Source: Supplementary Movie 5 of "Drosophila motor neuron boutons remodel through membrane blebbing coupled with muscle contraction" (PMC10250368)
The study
The authors film neuromuscular junctions, where motor neurons contact body-wall muscle, in live, partly dissected third-instar Drosophila larvae. They study how the neuron's outline changes at its boutons (the round swellings along the nerve terminal), with and without stimulation such as high potassium.

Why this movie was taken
It is the unstimulated (resting) condition, in HL3.1 saline, apparently with 0.5 mM calcium as in the matching figure. Larvae were not anaesthetised, so the muscle can contract and shift the tissue. The neuronal membrane carries CD4-Tomato, driven in all neurons by NSyb-Gal4, shown in grey; muscle is not labelled. Single panel; spinning-disk confocal, probably a maximum projection of a z-stack. The printed clock runs from 00:00 to 22:21, read as min:s, so about 9 s per frame over 150 frames. The scale mark is 2 µm. The arrows were added by the authors to mark sites to watch.

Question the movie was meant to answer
Does the shape of the nerve terminal change at rest, and if so where, how and how fast?

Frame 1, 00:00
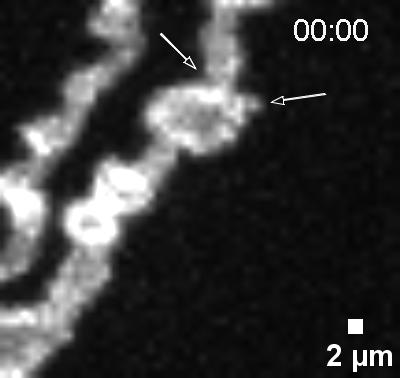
Motor neuron terminals lie on an unlabelled larval body-wall muscle, each a chain of boutons joined by thinner stretches of axon. Boutons are where an arriving action potential opens calcium channels, synaptic vesicles fuse and glutamate is released onto the muscle. CD4-Tomato reports the neuron's membrane, so the large bouton on the nearer branch, which has axon on both sides, shows a bright rim around a dimmer interior. The smaller, much brighter boutons further along that branch probably hold more membrane per unit of projected area, through folding, overlap or internal membrane. By the printed scale mark the large bouton is about 13 µm long, whereas larval boutons are typically 2–3 µm and at most about 5 µm across (PMC4158995), so absolute sizes here may be overestimates and proportions are safer.

A bouton's outline depends on the balance between its cortical actin and membrane tension, its internal pressure, and the muscle pressing around it. In other work, strong depolarisation makes these terminals grow filopodia or new boutons within minutes (PMC6709223), and such structures also occur without stimulation, at low frequency (PMC2724735). This preparation is unstimulated, so it tests what the outline does at rest.

At the start the branch is continuous and intact. The large bouton already carries a short, blunt projection on its outer side, at one arrow, while the other arrow marks a bare margin beside the connecting axon. One frame cannot tell whether that projection is growing, retracting or stable.

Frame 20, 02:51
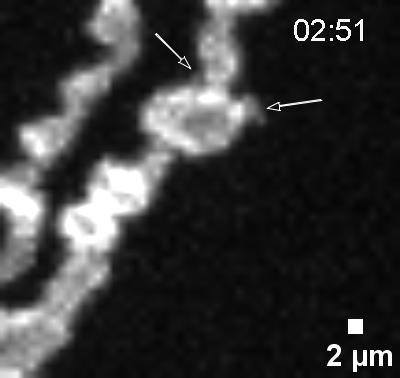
The large bouton is remodelling its outer projection without stimulation, while the rest of the terminal keeps its form. The projection shortens within the first half minute, sharpens into a point by about 00:54 and becomes blunt again by 01:30. From about 02:00 it spreads into a fainter flap whose tip bends back along the bouton. It therefore changes shape within tens of seconds, with a net gain in reach of only about half a micrometre by the scale mark.

Muscle movement shifts the whole branch slightly, but it cannot easily explain a projection that reshapes relative to its own bouton. Thin sheets and fingers are the shapes expected when actin assembly pushes membrane outward, but pressure can also push membrane out where it loosens from its actin cortex, as a bleb. The membrane marker shows neither actin nor pressure, so the cause stays open. The fainter signal fits a thinner process with less membrane in depth, or one partly leaving the imaged volume. At the other arrow, the margin has no definite outgrowth yet.

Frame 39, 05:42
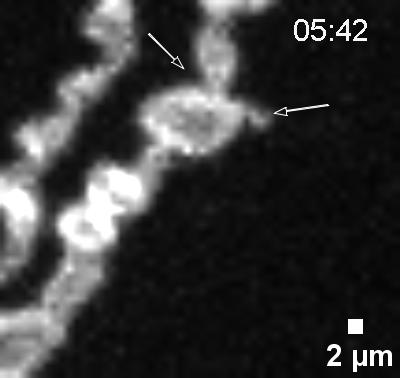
The large bouton lengthens its outer process while turning it from a flap into a thin, finger-like form. The bent flap narrows by about 03:45 into a fine neck with a slightly brighter tip. Relative to its own bouton, the tip moves out by about 1.3 µm by the scale mark between 02:51 and 05:42, much of it between 03:00 and 04:30, so that the kinked finger reaches about 4 µm from the rim. This is outgrowth as well as a change of shape, since the bouton's opposite margin and the connecting axon keep their positions relative to the branch.

A sheet narrowing into an advancing finger would fit a switch from branched actin to a bundled core, or membrane being pushed or drawn into a thin tube; CD4-Tomato cannot distinguish these. The brighter tip is probably membrane that is folded or swollen there, and nothing yet shows that it is becoming a bouton.

The margin at the other arrow remains bare. The small bright boutons and connecting axon keep their outlines, so resting remodelling is still local to one site on this bouton.

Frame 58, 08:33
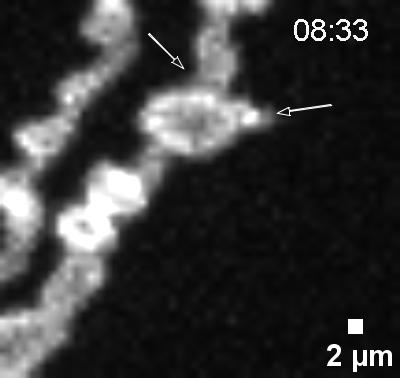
The large bouton fills its outer process with membrane while barely lengthening it. The kinked finger broadens into a blunter tab by 06:36, narrows again by 07:12 and 07:39, then thickens near its base by 08:06. Its tip gains less than half a micrometre, but CD4-Tomato in the process rises by more than half between 05:42 and 08:33 while the signal of the bouton body stays level. That steady gain, under shapes that come and go, points to a protrusion still enlarging rather than one merely turning over.

By 08:33 the process carries a compact, bright patch of CD4-Tomato partway along, with a faint tip beyond it. Membrane has probably moved in from the bouton and gathered there as a fold, swelling or internal membrane. Tilting toward the optical axis could also stack membrane in the projection, and neither says that a functional synaptic bouton is forming.

Beside the connecting axon, the margin at the other arrow shows a faint low mound at 08:15 and a haze at 08:33, too little to call an outgrowth. The neighbouring boutons keep their form.

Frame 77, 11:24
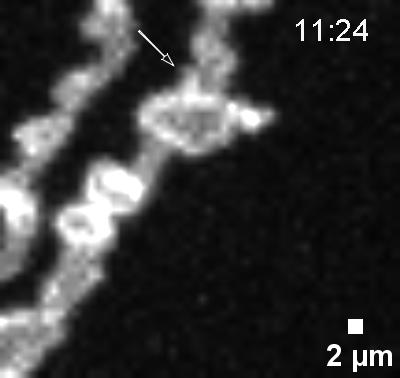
The large bouton opens a second site of remodelling at rest, putting out a new protrusion from the previously bare margin beside the connecting axon. A small nub stands there at 08:51, and a low shoulder builds from about 09:27 to 10:30. By 10:48 the shoulder has sharpened into a finger, which stays at nearly the same height to 11:24, when it is a tapered spike about 3 µm long by the scale mark, with a faint tip and a dark gap separating it from the axon.

The outgrowth takes about two minutes from nub to finger. A focused, tapering shape fits actin pushing membrane outward, while the broad shoulder before it could equally be membrane bulging under pressure; neither actin nor pressure is reported. The bouton rotating to expose a hidden process is less likely, because its neighbours and the axon keep their arrangement. The haze at 08:33 may have been an early trace.

The older outer process persists and keeps gaining CD4-Tomato, by about a third over these three minutes, with its bright patch now a compact swelling behind a pointed tip. Two sites on one bouton are therefore growing together while neighbouring boutons form nothing. The cause could be local to each site or shared within this bouton.

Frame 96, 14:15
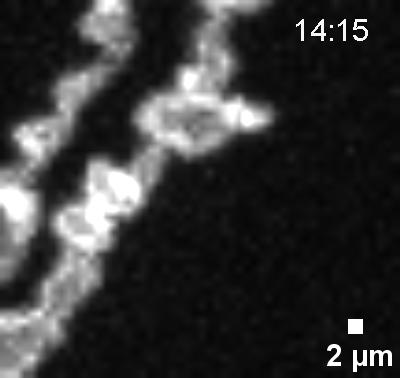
The large bouton nearly stops lengthening its new protrusion and converts it within about a minute and a half from a tapered spike into a compact knob. The spike is still slender at 11:51. By 12:18 it leans toward the connecting axon with a bright spot at its base, and by 12:54 CD4-Tomato is concentrated in a knob joined to the bouton by a dimmer neck. The knob changes outline but persists to 14:15, about 3 µm across by the scale mark and lying against the axon. Its reach grows by well under a micrometre, but its membrane signal rises by roughly three quarters, so it is gaining membrane and not just changing form.

Slower advance with continued membrane gain would fit a tip that swells, folds or curls back while more membrane arrives from the bouton. The older process also went from finger to bright patch, so both sites may share a sequence of extension and then compaction. A tip tilting toward the optical axis could look similar, and a knob this young need not be a functional bouton.

The older process keeps its length and total signal while its base thickens and brightens; neighbouring boutons show no comparable outgrowth.

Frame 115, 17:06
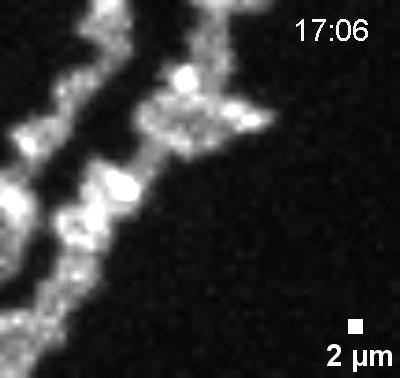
The large bouton enlarges its new protrusion, widening the compact knob away from the connecting axon. Between 14:15 and 17:06 the knob's free edge moves out by more than a micrometre, its width grows from about 3 to just over 4 µm by the scale mark, and its projected area rises by about three quarters, while its distance from the bouton hardly changes. The fast outgrowth of a spike is therefore followed by a slower swelling sideways that lasts minutes. CD4-Tomato in the knob rises with it, although the core is too bright on this display to read its density.

Membrane probably flows in from the bouton, pushed by pressure or supplied by vesicles, although a process curling toward the optical axis could add some width and brightness. The bouton body itself slowly dims over the same minutes, so the knob's gain is not a general brightening. A faint fringe on the knob's free side, seen at 15:09 and again from 16:39, lies where the edge is advancing and may be thin membrane there, near the resolution limit.

The older process keeps its reach, pointed tip and total signal while its bright membrane redistributes, merging into one streak and separating into two patches by 17:06. Growth thus continues at one site after stopping at the other, and the neighbouring boutons still form no protrusion.

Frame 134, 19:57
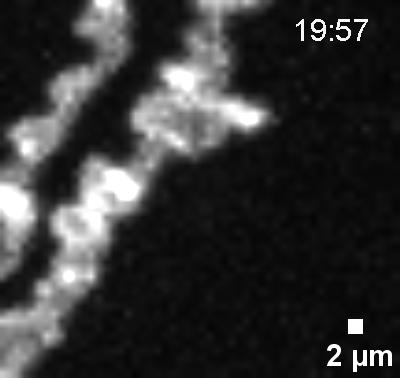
The large bouton slows and nearly finishes widening its new knob, while still reshaping both protrusions at rest. The knob gains only about a tenth more area and levels off by about 19:00, a little over 4 µm wide by the scale mark. On top of that trend it alternates between forms within about half a minute, broad at 17:33, wide again at 19:30 and a slanted oval by 19:57. It stays attached beside the axon. The older process gathers its two membrane patches near the tip by 17:33, then spreads them into a streak along the shaft by 19:57, with an unchanged reach of about 5 µm.

The levelling off suggests that whatever drives membrane into the knob has weakened, or that a new cortex or an attachment now resists it; none of these is labelled. The continuing flickers of shape show that the membrane stays deformable. The fringe does not become distinct processes, which weakens the filopodia reading.

Further along the branch, a bouton gathers a bright spot, present on and off from about 17:06 and lasting from about 18:27. It may be folded or internal membrane, and the bouton sends out no protrusion.

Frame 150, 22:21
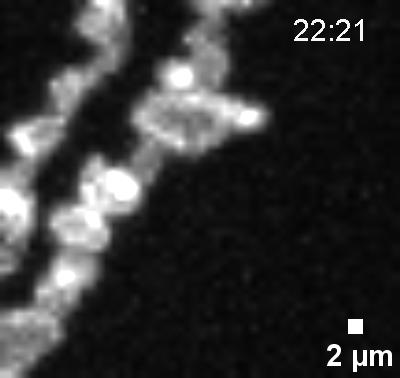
The large bouton ends the recording with both resting protrusions intact and no longer growing, each gathering its membrane into a compact spot. The newer knob is narrow at 20:24, broad again at 20:42–21:09, and round by 21:54, with almost no net gain in area. At 22:21 CD4-Tomato forms a dense core about 3 µm across by the scale mark, set off from the bouton by a dimmer band, perhaps a narrowed neck. The older process shifts between a streak and a tip-heavy form, ending with a bright tip on a dimmer base; its reach is nearly unchanged. Because these forms recur, the final one need not be an endpoint.

Further along the branch, the bouton with the bright spot keeps it as a larger, brighter one. Neighbouring boutons rearrange such internal patches but extend no new process comparable to those of the large bouton, so a gathered patch of membrane need not accompany outgrowth.

Across the movie, the resting terminal therefore changes shape locally. One bouton lengthens and fills an old process over about the first half, and builds a new one that rises within about two minutes, widens for several minutes more and lasts to the end. Actin pushing, pressure-driven bulging or both could drive this, and whether either protrusion becomes a functional bouton remains untested here.

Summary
A motor neuron bouton is a release site whose outline depends on cortical actin, membrane tension, internal pressure and the surrounding muscle. CD4-Tomato shows that one large bouton grows protrusions at two places at rest while the branch stays intact. Its outer process is a blunt stub at 00:00, a flap by 02:51, a kinked finger at 05:42 and a thick process with a bright patch at 11:24. Its tip advances by nearly 3 µm by the scale mark, about half of that between 02:51 and 05:42, then holds from about 12:00. Its membrane signal rises several-fold over the same time.

Beside the connecting axon, the second margin is bare until about 08:15–08:51. It puts out a finger by 10:48, which becomes a knob by 12:54. The knob then widens from about 3 to just over 4 µm between 14:15 and about 19:00, and is still present at 22:21. Flaps, fingers and spikes suggest local actin assembly, while the swelling into a rounded knob suggests pressure-driven bulging (a bleb). Actin and pressure were not measured here.

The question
Yes, the terminal's shape changes at rest, and the movie answers this clearly for one bouton. The change is local: the outer process lengthens and fills (00:00, 05:42, 11:24), and a new protrusion appears at the previously bare margin (05:42 against 11:24), then swells into a lasting knob (14:15, 17:06, 22:21). Reshaping takes tens of seconds, rise of the new protrusion about two minutes, and its widening several minutes more; the knob lasts about ten minutes, to the end. The authors caption this movie as bouton formation without stimulation, which fits these two sites.

How this happens is answered only partly. Growth relative to a steady bouton margin and axon rules out simple tissue shift, but CD4-Tomato cannot separate actin pushing from pressure, and tilt may contribute to brightness. Sizes rest on a scale mark that makes the large bouton about 13 µm long, against a usual 2–5 µm (PMC4158995), so real sizes may be smaller. One terminal cannot give a frequency or show whether a functional bouton forms.

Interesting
Both protrusions pass from a thin form to a compact, CD4-Tomato-rich one and gain membrane as they do (11:24, 17:06, 22:21), while the bouton body slowly dims. This could be a shared maturation step in which membrane flows or is delivered there. I am fairly sure of the gain and unsure of its source. Imaging a cytosolic volume marker, then electron microscopy of the same site, would test it.

Growing blebs start without filamentous actin and acquire a cortex later (PMC3989058). In the authors' companion resting movie with F-actin labelled, a new swelling has about a quarter to a third as much F-actin per membrane signal as the nearby nerve. A similar test here would show whether the finger and the knob differ in mechanism. I have moderate confidence that pressure contributes to the knob and little about the finger.

Further along the branch, another bouton gathers a lasting bright spot from about 18:27 without any protrusion. Membrane can therefore collect inside a resting bouton without reshaping it. I am sure of the spot and unsure what it is; endosome and vesicle markers would help.

The new knob persists without stimulation, so it could be an early bouton. I have moderate confidence in that as a shape and none in its function. Following it for hours, with Bruchpilot marking active zones and postsynaptic glutamate receptors labelled, would show whether it becomes a synapse.

